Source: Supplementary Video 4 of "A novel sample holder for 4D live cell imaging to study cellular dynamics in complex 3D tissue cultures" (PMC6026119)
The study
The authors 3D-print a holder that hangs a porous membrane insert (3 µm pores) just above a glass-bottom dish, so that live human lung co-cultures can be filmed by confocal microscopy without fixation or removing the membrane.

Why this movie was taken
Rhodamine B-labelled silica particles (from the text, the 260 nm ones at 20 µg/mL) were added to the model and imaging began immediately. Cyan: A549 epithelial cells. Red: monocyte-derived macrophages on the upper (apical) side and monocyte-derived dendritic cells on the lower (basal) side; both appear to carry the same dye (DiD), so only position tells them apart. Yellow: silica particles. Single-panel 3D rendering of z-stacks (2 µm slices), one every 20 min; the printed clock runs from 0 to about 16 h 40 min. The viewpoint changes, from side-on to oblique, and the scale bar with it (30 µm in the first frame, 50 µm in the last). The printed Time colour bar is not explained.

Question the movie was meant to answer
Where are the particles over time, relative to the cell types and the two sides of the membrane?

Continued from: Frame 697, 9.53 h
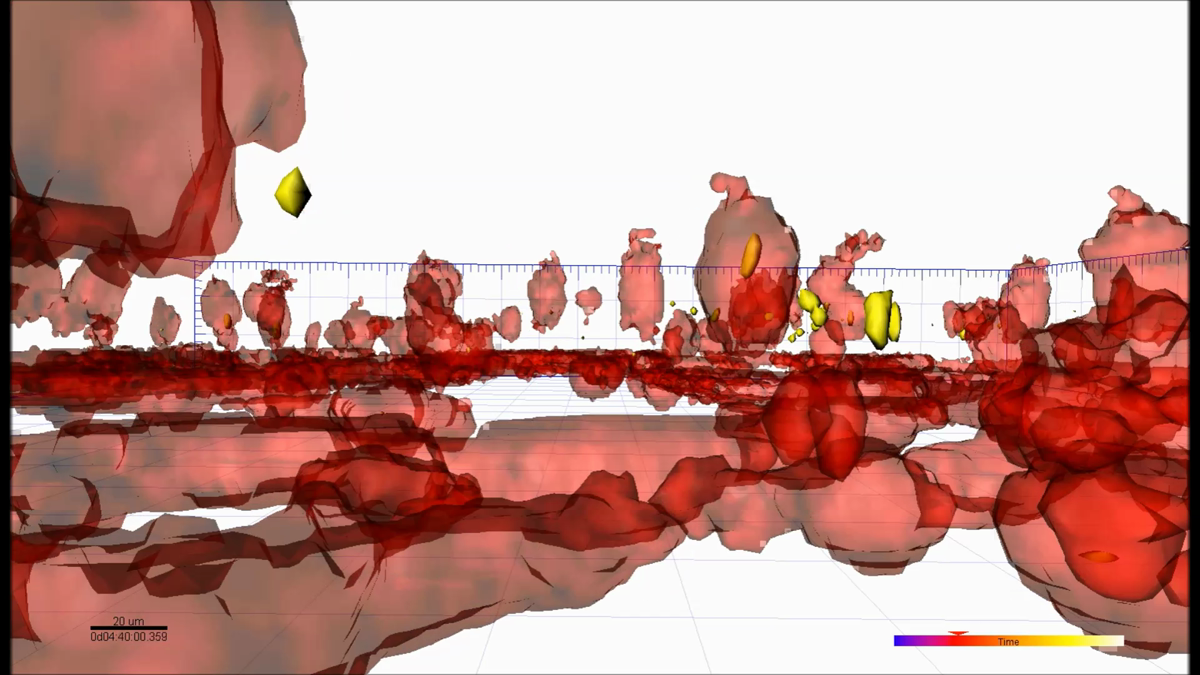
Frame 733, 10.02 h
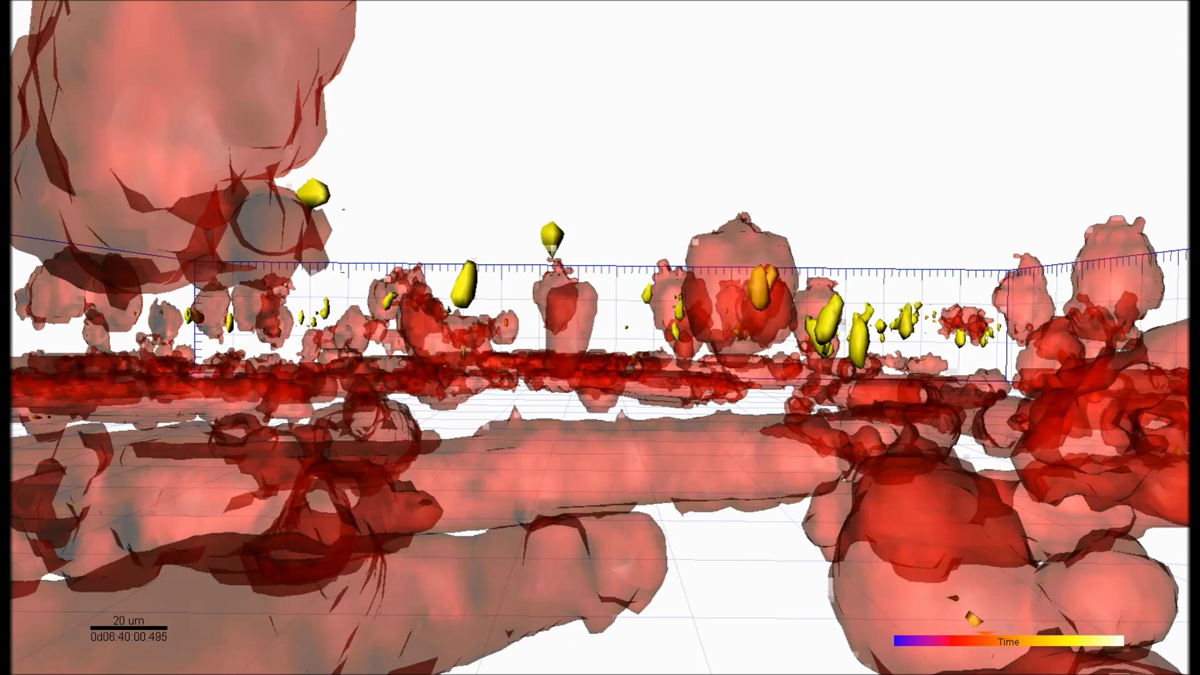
Silica exposure is intensifying apically, but macrophages do not appear to be clearing it. Between 4 h 40 min and 6 h 40 min, many new clusters become visible in the epithelial layer, mostly outside DiD-positive bodies. One high cluster, present from 5 h, sits beside the central macrophage until 5 h 40 min, then moves away toward a neighbouring DiD-positive body, perhaps carried by unseen A549 cells. The central macrophage itself still overlaps silica.

The nearest apical macrophage reshapes repeatedly beside silica, but the cluster across its outline at 6 h looks in front, and silica lies outside again 20 min later: contact, not demonstrated uptake. Likewise, the spot I judged probably internalised by the small DiD-positive body lies outside it by 6 h 20 min, weakening that claim.

Lower in the view, presumed dendritic cells separate again, one sheet ending in a rounded, withdrawing margin. The deep mass shifts and enlarges, and an intermittent silica spot broadly shifts with it. That fits association with the cell, but a spot on the membrane above it, moving with the drifting sample, would look much the same.

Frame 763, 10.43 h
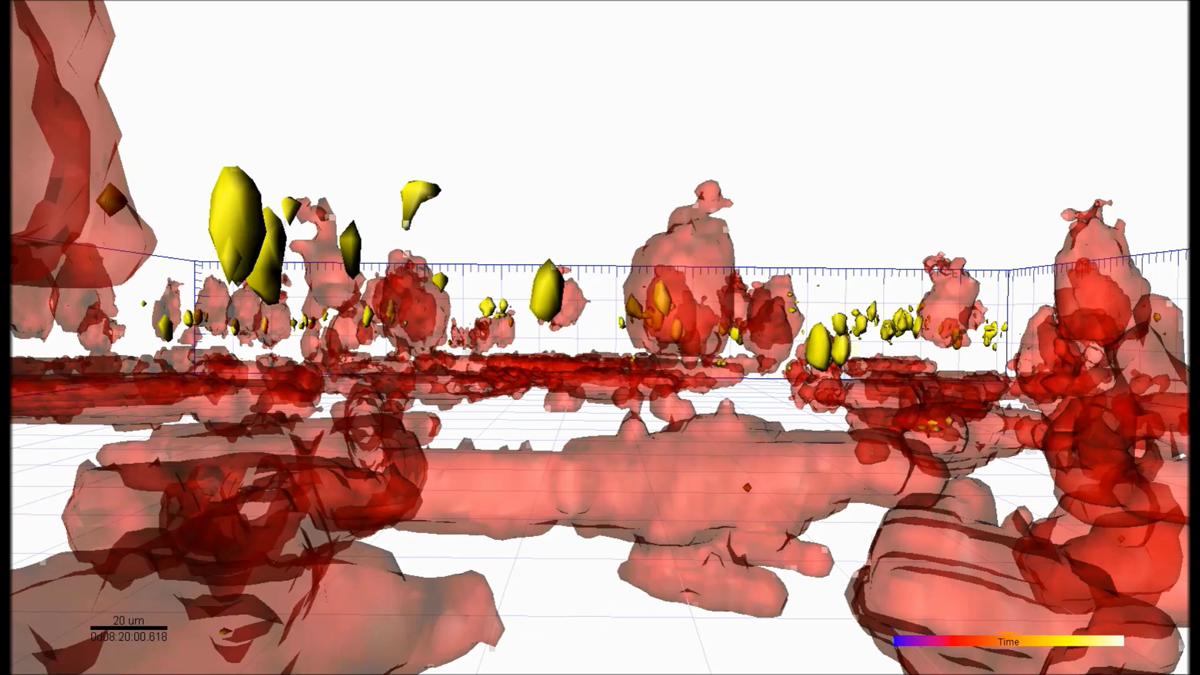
The central macrophage is probably carrying silica, so I understated clearance in my last note. Between 6 h 40 min and 8 h 20 min it shifts slightly sideways and pushes up a narrow apical protrusion, while several silica spots stay within its outline and change place with it. The paired clusters to its side barely move, arguing against general drift. Firm surface attachment would look the same.

The nearest apical macrophage instead withdraws, leaving large silica clusters outside DiD-positive cells from 7 h onward. They change shape but persist, so aggregation or epithelial uptake appears to outpace capture here.

Lower down, one presumed dendritic sheet retracts its margin and leaves a pointed lobe behind; a bulge under the membrane enlarges, then is gone by 8 h 20 min. The deep mass's silica spot fades from view, and small spots now overlap other low-lying bodies. The side-on view of the same hours shows no silica clearly below the membrane, so these spots are more likely at membrane level than evidence of wider basal passage.

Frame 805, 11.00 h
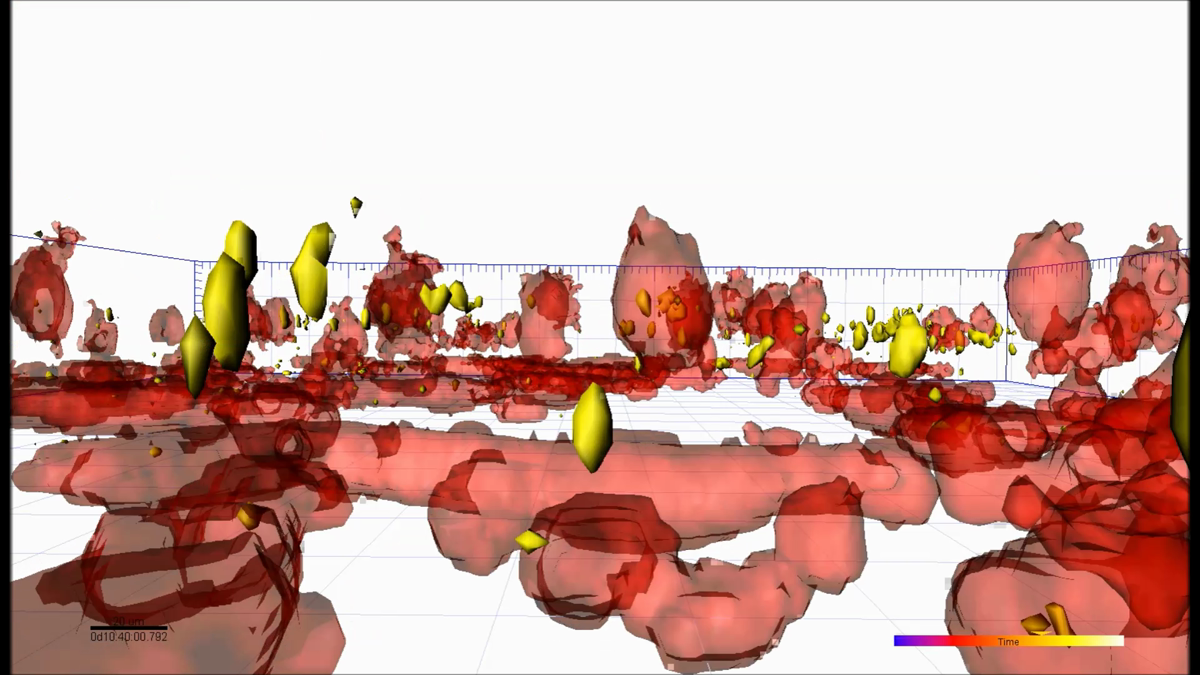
Silica is now gathering at the membrane, while apical capture stays incomplete. Specks multiply along the DiD band late in the interval, between 10 h and 10 h 40 min. The large clusters outside DiD-positive cells appear lower between 8 h 20 min and 10 h 40 min, but they lie close to the viewer, where the culture's slight downward drift is greatly magnified; they still sit above the membrane, so true sinking is not established. Spots low in the view also become larger and more numerous. One lies at the edge of a presumed dendritic cell lobe in the last two views, which favours association, but it may be at the membrane rather than beneath it.

The nearest apical macrophage had not simply withdrawn, as I wrote: it returns over the clusters around 9 h 20 min, then leaves again with silica still there, consistent with repeated probing without clearance. The central macrophage loses its narrow protrusion and shifts sideways with several spots still within its outline, strengthening the case for carriage.

Below the membrane, one lobe becomes several rounded bulges, so dendritic cells are probably rounding up or gathering there.

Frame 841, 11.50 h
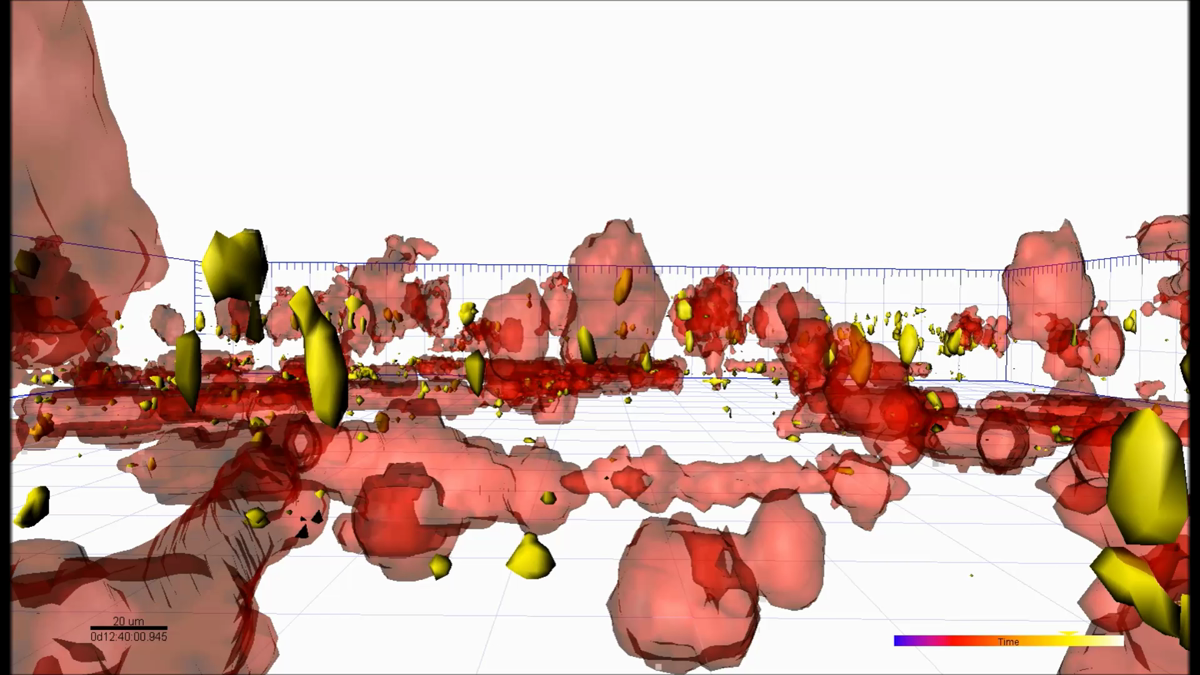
Silica is now gathering at the membrane more persistently, though dendritic cells do not clearly hold it. Between 10 h 40 min and 12 h 40 min, specks multiply along the membrane's DiD band, and larger clusters recur over a presumed dendritic sheet from 11 h 20 min before shrinking by the end. The spot I had tied to a dendritic lobe becomes larger, but by 12 h 20 min it lies clear of any DiD-positive body as the cells reshape, weakening that association. It may be held on the membrane, just beneath it, or by an unlabelled cell; its height is too uncertain in this view to call it basal.

Presumed dendritic cells keep remodelling: their broad sheet opens at 12 h and is narrowly bridged by 12 h 40 min, while several bulges below give way to a rounded mass.

The nearest apical macrophage returns, spreads across silica around 11 h 40 min, then draws back with large clusters still outside: another probe without evident clearance. One large cluster abruptly disappears after 12 h with no macrophage visibly engulfing it, so breakup or loss from detection is more likely than capture.

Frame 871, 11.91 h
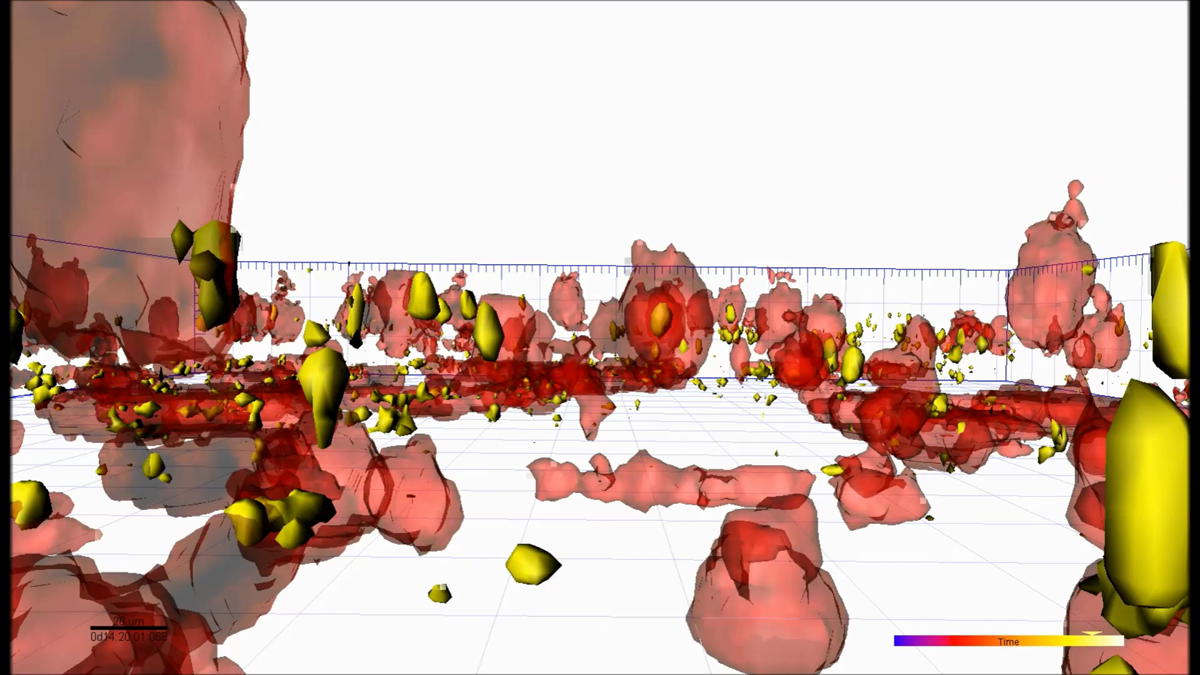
Silica is now being held around membrane level, though on which side remains unclear. At 13 h on the printed clock a large irregular cluster appears over the ridge of a presumed dendritic cell, and it stays there through 14 h 20 min while the ridge reshapes. It lies mostly in front of the DiD surface, so attachment to the cell or to the membrane nearer the viewer is likelier than complete engulfment. The isolated cluster I called possibly free barely moves over 100 min. Loose aggregates should sink, and by 14 h 20 min its height fits a position close to the membrane or a little below it, so it is probably anchored there or on an unlabelled cell. Specks keep multiplying along the membrane.

Presumed dendritic cells are still remodelling: the narrow bridge thins and breaks by 14 h, while the paired masses below merge in outline, through contact or overlap.

Apically, the nearest macrophage draws back, then spreads again and meets silica by 14 h 20 min. A large cluster nearby gives way to smaller ones after 13 h, favouring breakup. The central macrophage keeps silica within its outline, finally ringed by denser DiD signal, consistent with internalisation or an overlapping cell.

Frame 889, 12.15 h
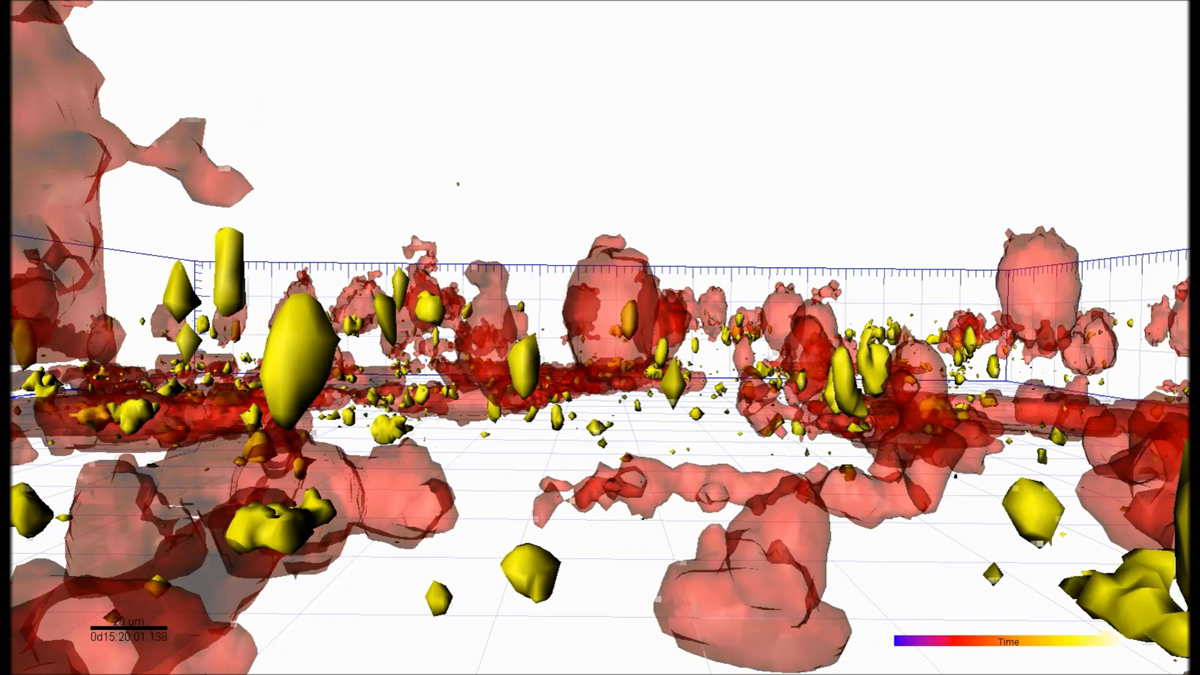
Silica continues to collect faster than the nearest apical macrophage captures it. Between 14 h 20 min and 15 h 20 min on the printed clock, that macrophage draws back step by step, leaving silica clusters outside it, then shows a narrow protrusion high above them in the last view. This looks like exploration not yet directed at the silica. Farther back, several larger clusters form beside DiD-positive bodies in the epithelial layer, but mostly outside their outlines.

The denser DiD ring around the central macrophage's silica was probably an overlapping neighbour rather than a sign of internalisation: by 15 h the dense body lies to one side. The silica remains within the macrophage's outline, now nearer its edge.

At membrane level, the large cluster stays over its ridge and the isolated one keeps its place, supporting retention there. Specks now spread across the membrane plane, seen slightly from above, in the spaces between DiD-positive cells as well as over them. The separated dendritic strand rejoins the neighbouring mass, and the merged masses below flatten, so presumed dendritic cells are still reaching out and reshaping rather than simply retracting.

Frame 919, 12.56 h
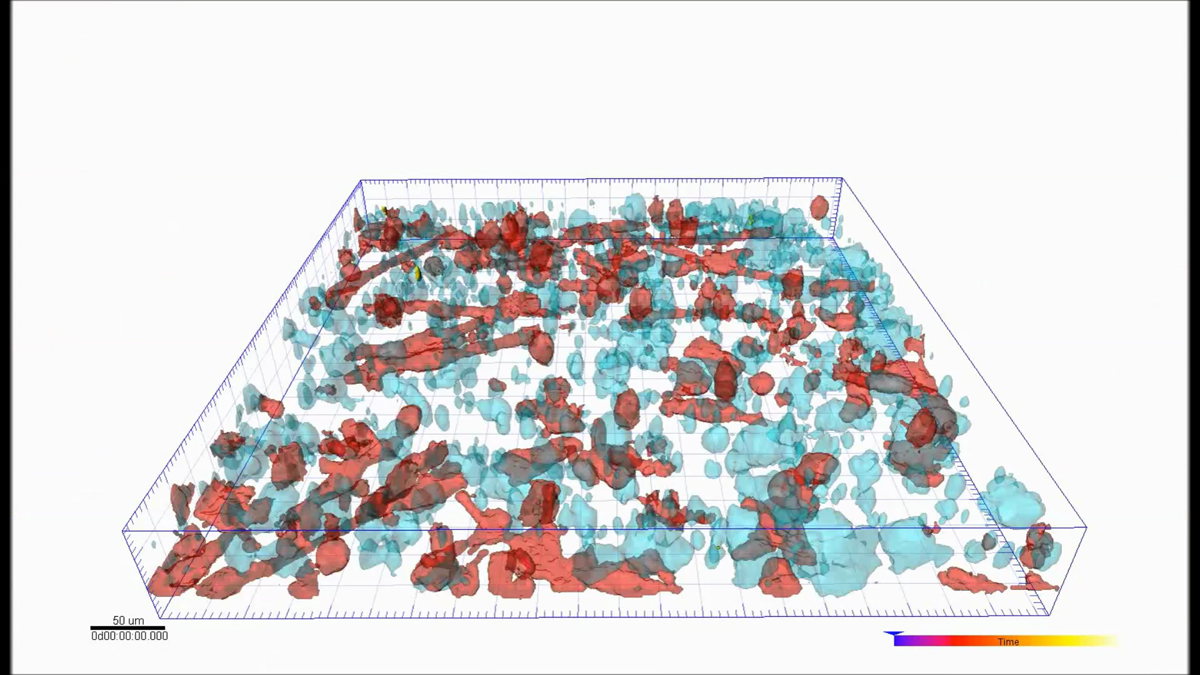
By 16 h 40 min silica covers much of the membrane plane, between DiD-positive cells as well as over them, yet individual cells are not holding it as firmly as I thought. The large cluster over the presumed dendritic ridge is nearly gone by 15 h 40 min and does not return, so breakup or detachment is likelier than engulfment, since silica inside these translucent cells should still show. The isolated cluster near the membrane changes shape but stays. A dendritic strand shortens, extends and shortens again. Apically, the nearest macrophage broadens, then withdraws from two persistent clusters, while the central one still overlaps silica.

Back at time zero, the whole culture shows A549 cells in patches with unlabelled gaps. If not thin or dim cells lost from the rendering, these are possible routes past the epithelium. DiD signal forms separate rounded and elongated bodies, so the near-continuous membrane band in the side views was largely cells overlapping edge-on. Silica is again sparse.

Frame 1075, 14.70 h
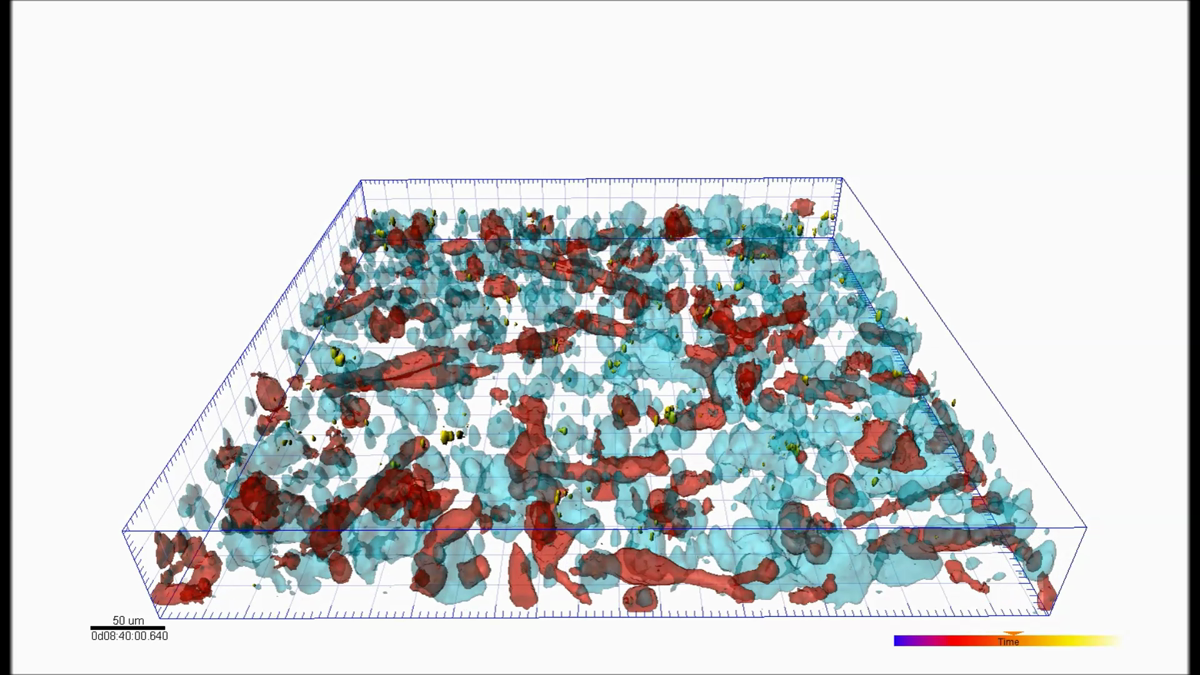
Silica accumulates across the whole culture, not just in the patch I followed closely, and much of it gathers outside DiD-positive cells. Detectable clusters are scarce until about 4 h 20 min on the printed clock, then widespread by 8 h 40 min, over A549 patches and in unlabelled gaps. A549 signal meanwhile covers about a third more of the view, filling some gaps, probably by spreading or rearrangement, although vertical drift could bring more cells into the rendering. The remaining gaps could let silica reach the membrane, or contain unlabelled cells.

One group of spots builds from 2 h 40 min around two DiD-positive bodies and ends as a compact cluster between them as they separate, consistent with shared contact but not clear engulfment. The large cluster present through 8 h 20 min overlaps a DiD-positive cell from this angle, though it stood clear of DiD in the side view. That cell changes from a broad triangle to a long spindle while the cluster barely moves, so the cell is probably passing beneath it rather than carrying it. The cluster is missing only in the last view.

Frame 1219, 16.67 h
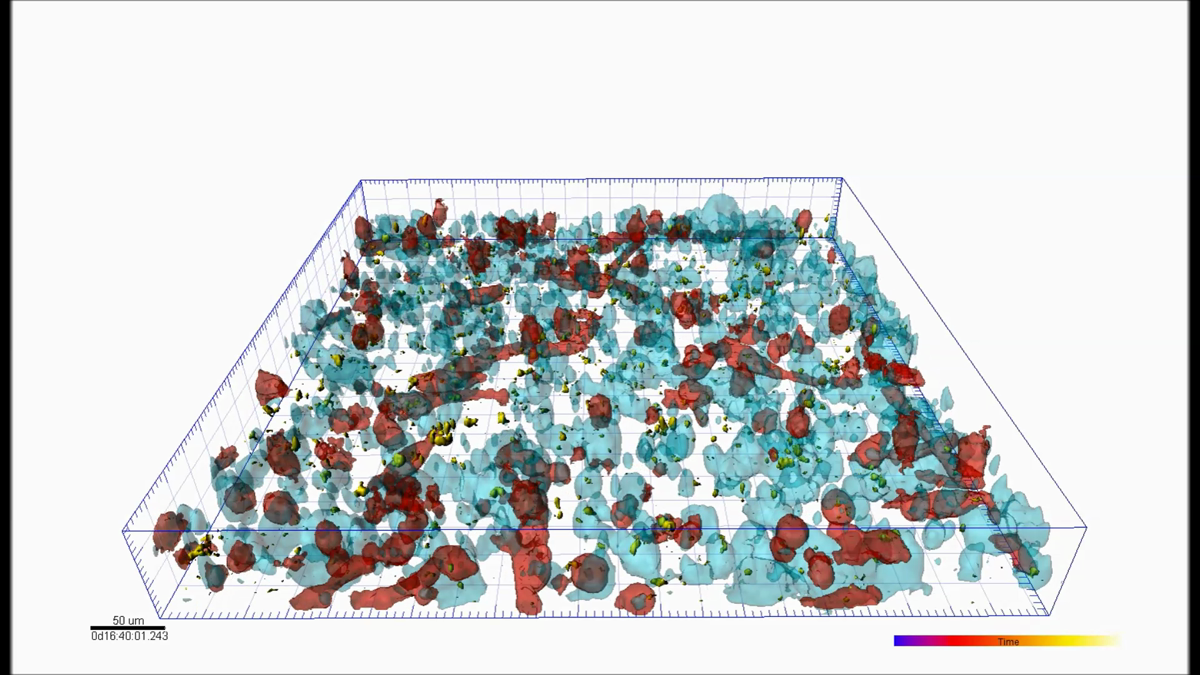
Silica loading keeps rising across the whole culture, and macrophages still do not contain most of it. Clusters increase modestly until about 12 h 40 min on the printed clock, then multiply, so that by 16 h 40 min they dot both A549 patches and the remaining unlabelled gaps. Continued settling, aggregation and endosomal concentration in A549 cells could all contribute; this angle cannot sort apical from basal silica. The large cluster missing at 8 h 40 min is visible again at 13 h with no DiD-positive cell beneath it, so the spindle had not carried it off.

One elongated DiD-positive cell reaches a cluster by 11 h 20 min and carries silica at its tip and along its body by 12 h 40 min. The tip signal is missing at 14 h but later returns, and a larger deposit ends beside a shortened process. This fits contact and partial capture that does not clear the site.

Many DiD-positive spindles shorten, and rounded bodies become commoner, especially in the last hours, so DiD covers about a fifth less of the view than at 8 h 40 min. Contraction, migration or declining health could explain this. Silica need not be the cause: in the authors' companion co-culture film, whose caption lists no particles, labelled dendritic cells also drew in and thickened over a similar time.

